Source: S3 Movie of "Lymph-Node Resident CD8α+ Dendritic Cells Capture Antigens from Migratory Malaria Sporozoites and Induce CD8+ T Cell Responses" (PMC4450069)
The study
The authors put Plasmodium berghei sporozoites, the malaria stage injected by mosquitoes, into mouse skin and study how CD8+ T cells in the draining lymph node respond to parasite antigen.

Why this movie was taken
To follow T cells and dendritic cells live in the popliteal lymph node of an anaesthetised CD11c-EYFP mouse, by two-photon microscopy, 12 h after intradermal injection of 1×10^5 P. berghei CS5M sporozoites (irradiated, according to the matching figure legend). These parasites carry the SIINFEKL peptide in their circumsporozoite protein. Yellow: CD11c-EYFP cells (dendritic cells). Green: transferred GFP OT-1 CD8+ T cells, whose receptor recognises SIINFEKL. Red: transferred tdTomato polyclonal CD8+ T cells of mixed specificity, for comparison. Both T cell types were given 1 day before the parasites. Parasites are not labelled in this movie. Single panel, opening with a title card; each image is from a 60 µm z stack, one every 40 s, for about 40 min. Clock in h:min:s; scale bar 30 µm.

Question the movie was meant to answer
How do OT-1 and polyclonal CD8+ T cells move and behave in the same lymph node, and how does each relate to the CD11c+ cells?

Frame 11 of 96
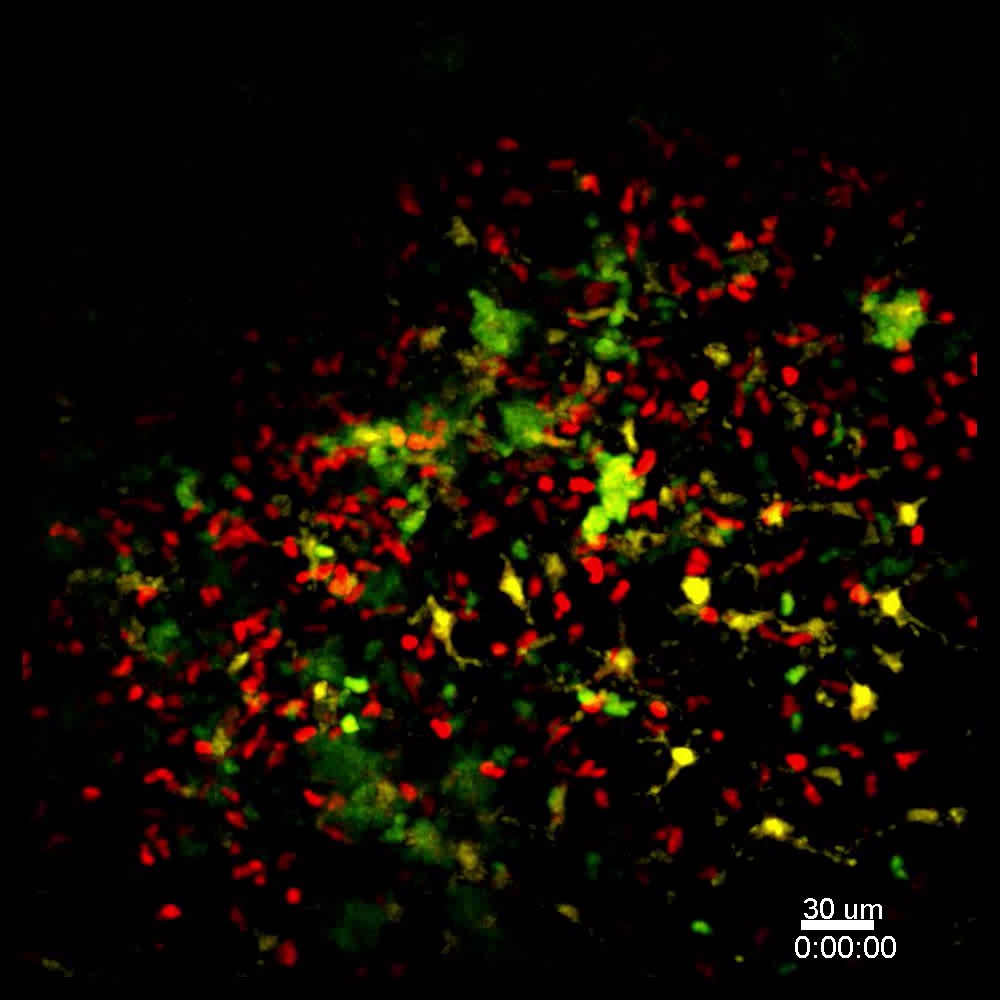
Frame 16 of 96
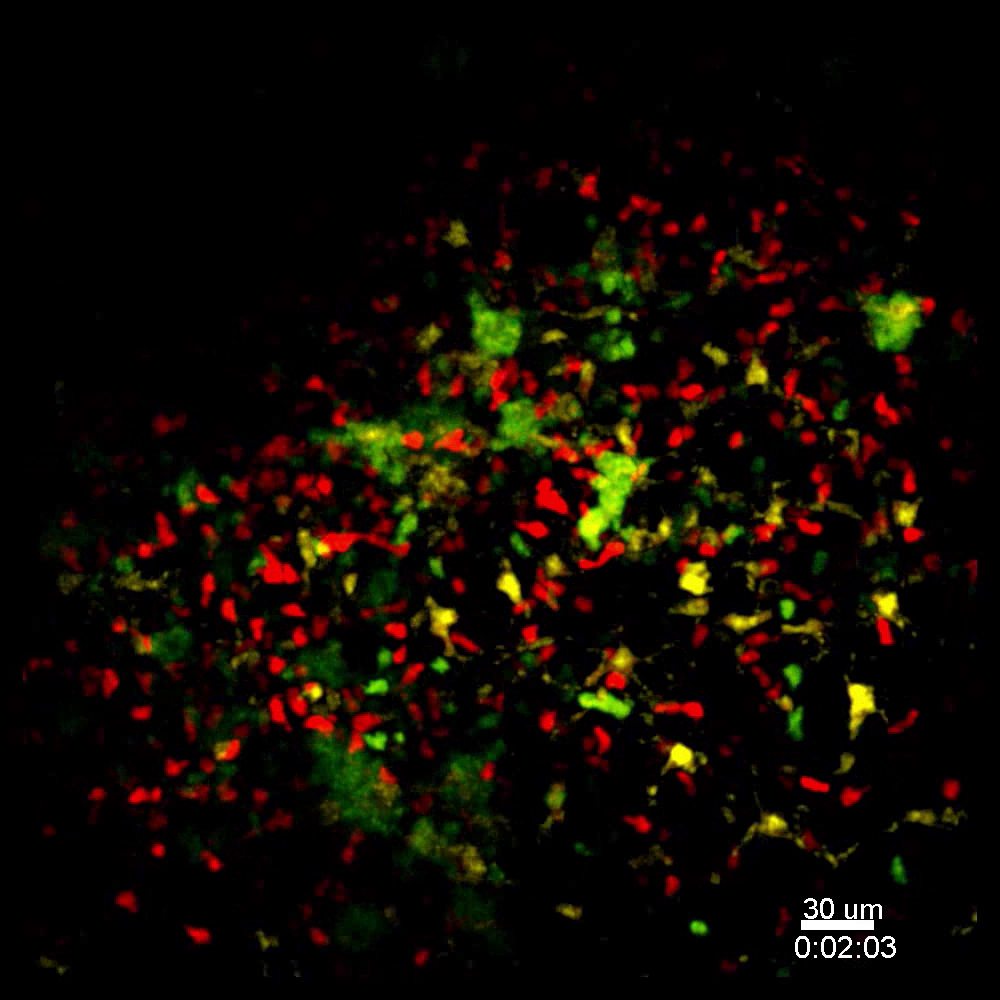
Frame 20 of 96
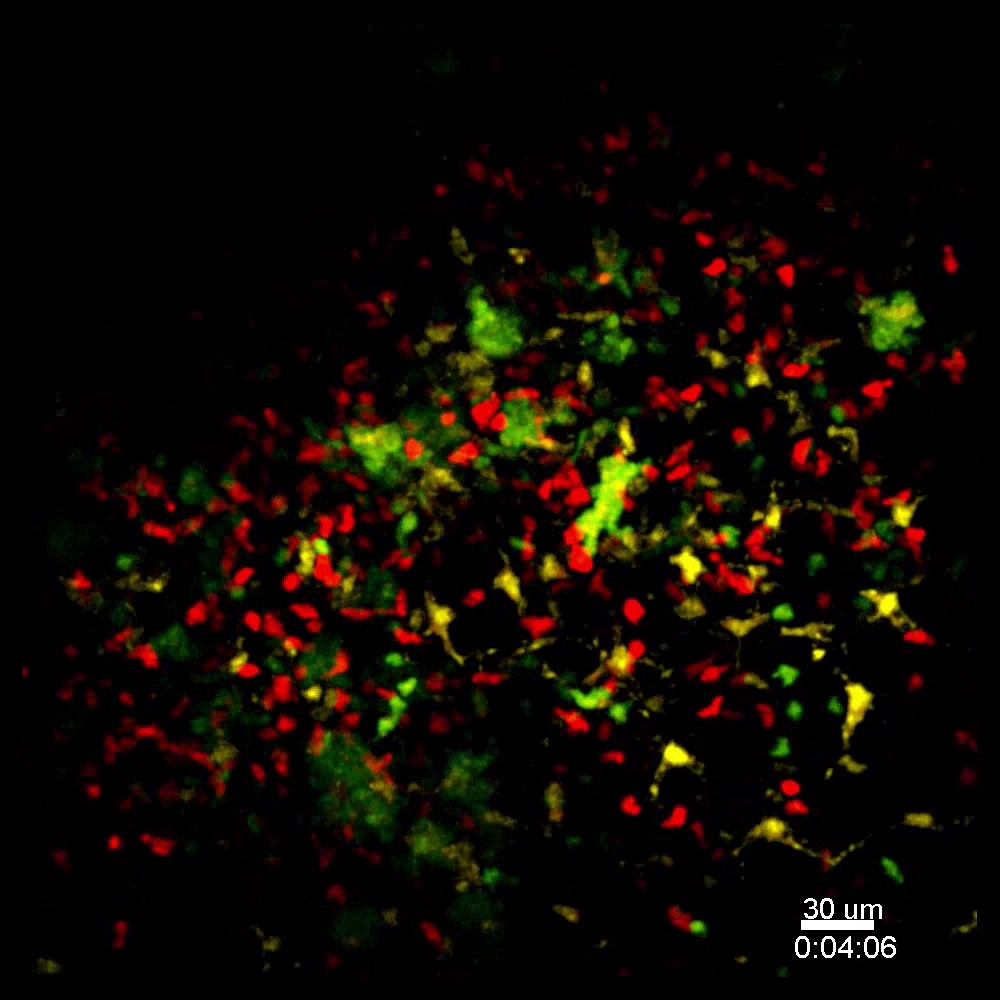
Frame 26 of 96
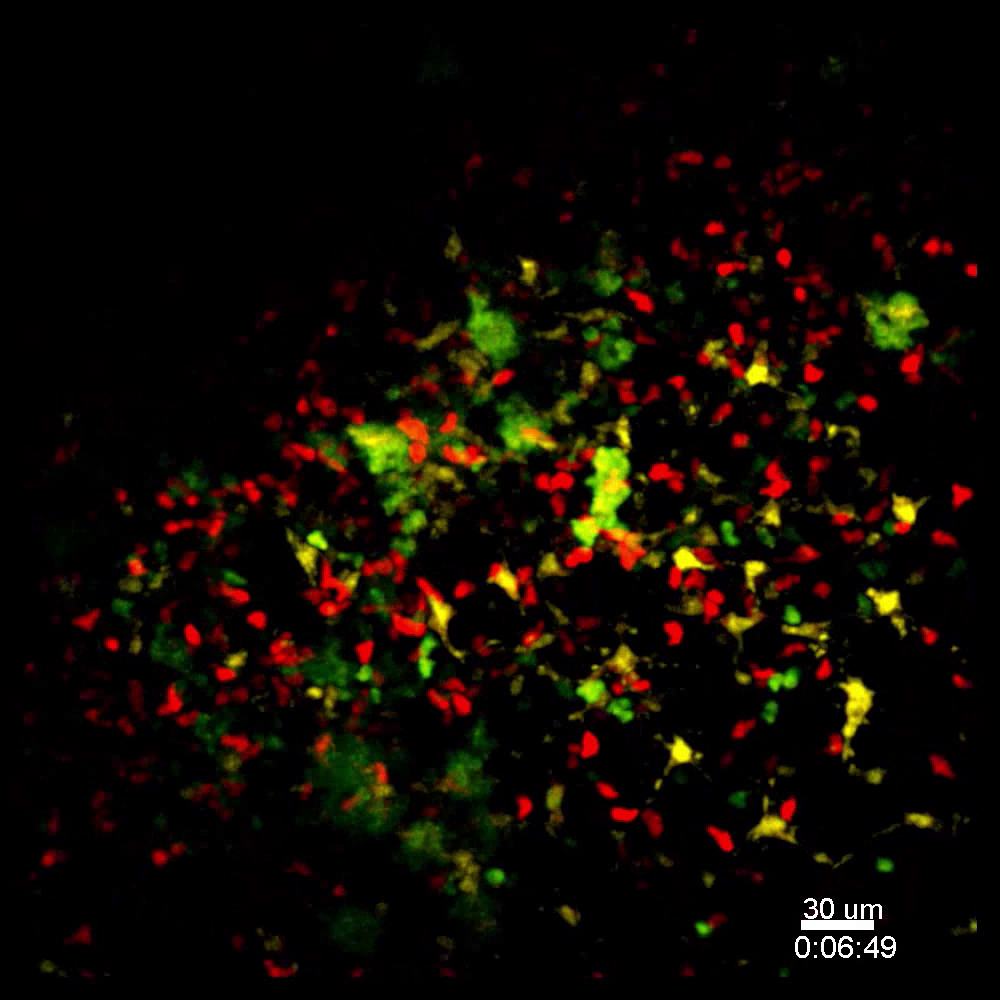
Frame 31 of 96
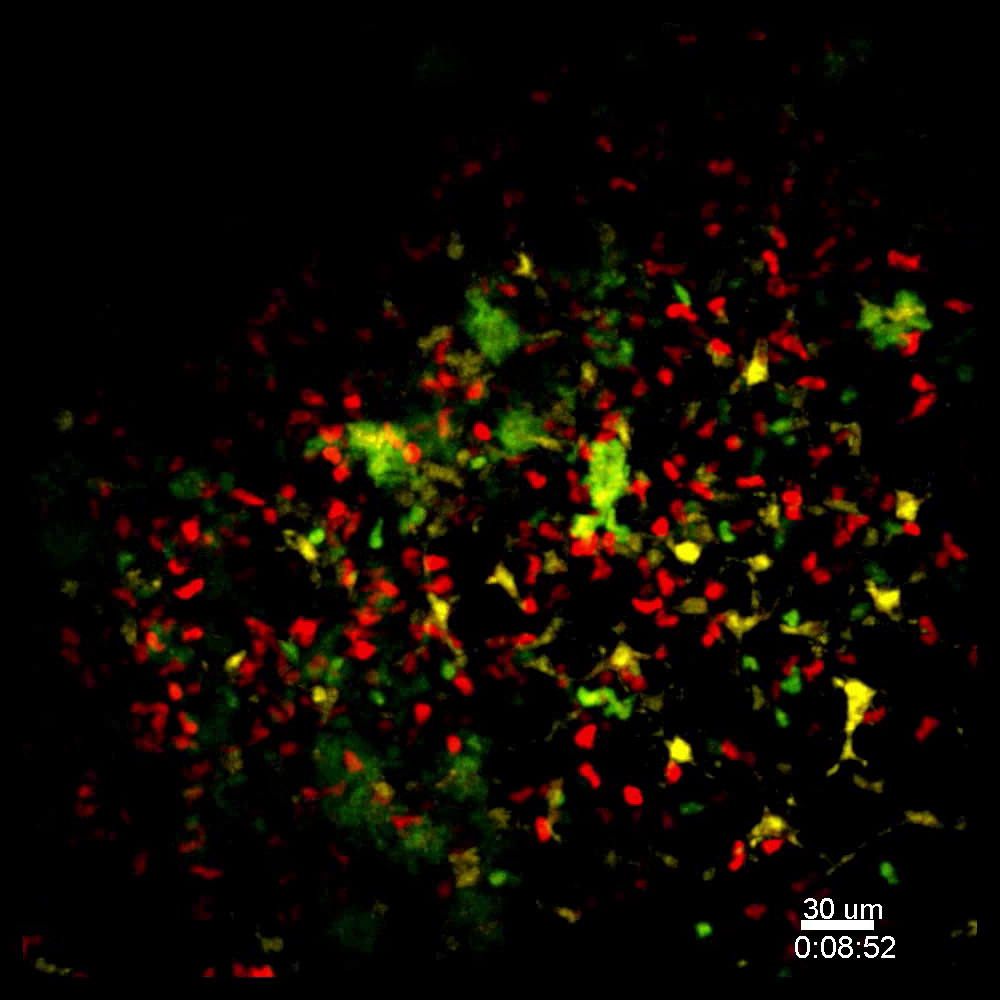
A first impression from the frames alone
OT-1 cells repeatedly loosen and regroup along a lasting dendritic process without dispersing. Seen: the group goes from bar to string, two clumps, string, separate rounded cells, bar, and two clumps again. It stays beside a small CD11c-EYFP core with a fine process for 38 min. Inference: each T cell is held by the presenting surface more than by its neighbours, and cells may crawl along one process and share access to it. Arrest here would be confinement to a surface, not immobility. Neither contact nor member identity is proven in a projection.

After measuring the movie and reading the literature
T cells jostle around one small dendritic-cell knob
In one group of malaria-peptide-specific T cells, seen for all 38 minutes, the cells keep changing shape and spacing around a small branching CD11c+ knob without the group dispersing; whether they truly touch it, crawl along it or swap members cannot be settled from this projection.

Three things the idea needs could not be tested: contact in depth, identity of group members, and what holds them. The files are projections at 41 s with no blockade or no-antigen movie.

What is seen concerns one group in one lymph node. After removing repeats (57 real images) and correcting drift, a handful of OT-1 cells sit on both sides of a small yellow node with its own process, 19 µm from the star-shaped body. The node stands bare between the cells at frames 53-56, so it is not a colour overlap. OT-1 signal lies within 1 µm of the node in 57/57 images, and 100/124 pieces within 2 µm. The star's body has none nearby in 57/57. Its faint arm is less clear: strict masks give 0-3/57 images of contact, lenient ones 54-57/57. The first reader's partner may therefore be shared rather than wrong.

The group is restless: one to four pieces, image-to-image overlap 0.53. Its place stays occupied: bright green persisted for 16 further images in 21/22 starts, against 23/63 for other right-side blobs and 95/313 overall. That shows occupancy, not that the same cells stayed. Red cells visit for at most about 3.4 min. One lone OT-1 cell stays at another CD11c+ body for 57/57 images and reshapes too, so neighbours are not required; this is a single cell.

Several measurements go against a stronger story. The group is only slightly slower than other right-side OT-1 objects (2.7 against 3.5 µm/min). Random positions look persistently green in 5.6% of cases because of diffuse patches. Among 47 cores, one scores higher than the node for two-sided green, though in such a patch. Signal on the two sides is not anticorrelated, so the one apparent crossing at frames 53-65 is a candidate only. Six to 24 pieces lie near neither structure.

The source legend already says stable contacts. Fig 5 plots slow, confined tracks. Fig 4B and S4 Fig show fixed clusters with a CD8α+ DC, and S3 Fig shows scattered cells without the peptide. Rearrangement within a group is not described in what was read. That durable contact need not mean immobility is published: naive CD8 T cells stay for hours on stimulatory spots while motile (PMC5775504). What remains is one clear live example of a known behaviour.

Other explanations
Not mutually exclusive.
(1) Shape change of arrested cells plus projection overlap, without real crawling: 0.4. FOR: the lone cell does this alone; lasting W and E groups in the kymograph; no W/E anticorrelation. AGAINST: separate cells spread and close up over several µm in frames 50-64.
(2) The star-shaped cell's arm, as the first reader implied, is an equal or main anchor: 0.25. FOR: lenient mask, 54-57/57 images. AGAINST: strict masks, 0-3/57; star body 0/57; the group flanks the node.
(3) Node at another depth, chance co-location: 0.1. FOR: projection; 5.6% of random positions. AGAINST: 57/57 with two-sided flanking.
(4) T cell-T cell adhesion as main holder: 0.15. FOR: bars look fused. AGAINST: cells separate at frames 52-58 yet stay; lone cell.
(5) Members exchanged while the group persists: at least one exchange 0.2. FOR: dim green cells pass close (frames 11-28, 50, 55); tracks break. AGAINST: no clear departure of a bright cell. The occupancy test cannot exclude this.
(6) Bleed-through making the node: less than 0.03 (isolated at frames 53-56).
(7) Drift, repeats or splices: excluded as the cause.

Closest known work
Nearest: PMC5775504 (opened; Mayya 2018): naive CD8 T cells stay for hours on cell-sized stimulatory spots while kinapse motility continues, and published T-DC conjugates are read the same way. Same: durable, confined yet motile contact. Left as new: only one live example of several OT-1 cells sharing a small CD11c+ node after sporozoites.
PMC2700268 (opened): OT-1 GFP with CD11c-YFP in Toxoplasma infection, contacts lasting whole imaging periods. Differs: other pathogen; no within-group rearrangement in the passages read.
PMC6743022 (opened): LCMV; synapse-like and kinapse-like motility, occasional P14 clusters. Differs: DCs not visualised.
PMC5501581 (not opened; abstract opening): immediate stable CD8-DC contacts in spleen.
PMC4450069 (source, opened): stable contacts; fixed clusters around a DC.

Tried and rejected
W/E exchange by anticorrelation: none (r = 0.01 raw, -0.06 detrended; shifted planes -0.18 to 0.01). Blob tracking for identity: 11 broken tracks for mostly 3-5 blobs, not usable. Random-position null: 5.6% positive from diffuse green, so persistence alone is weak. Two-sidedness as unique to the node: rejected, another core scores 96% and two more 53-58%, all in or near diffuse green. 'No OT-1 cell touches the star cell', in my first draft: withdrawn; true for its body (0/57) but not for its faint arm. Group much slower than neighbours: not supported (2.7 against 3.5 µm/min). Star body as sole anchor: rejected.

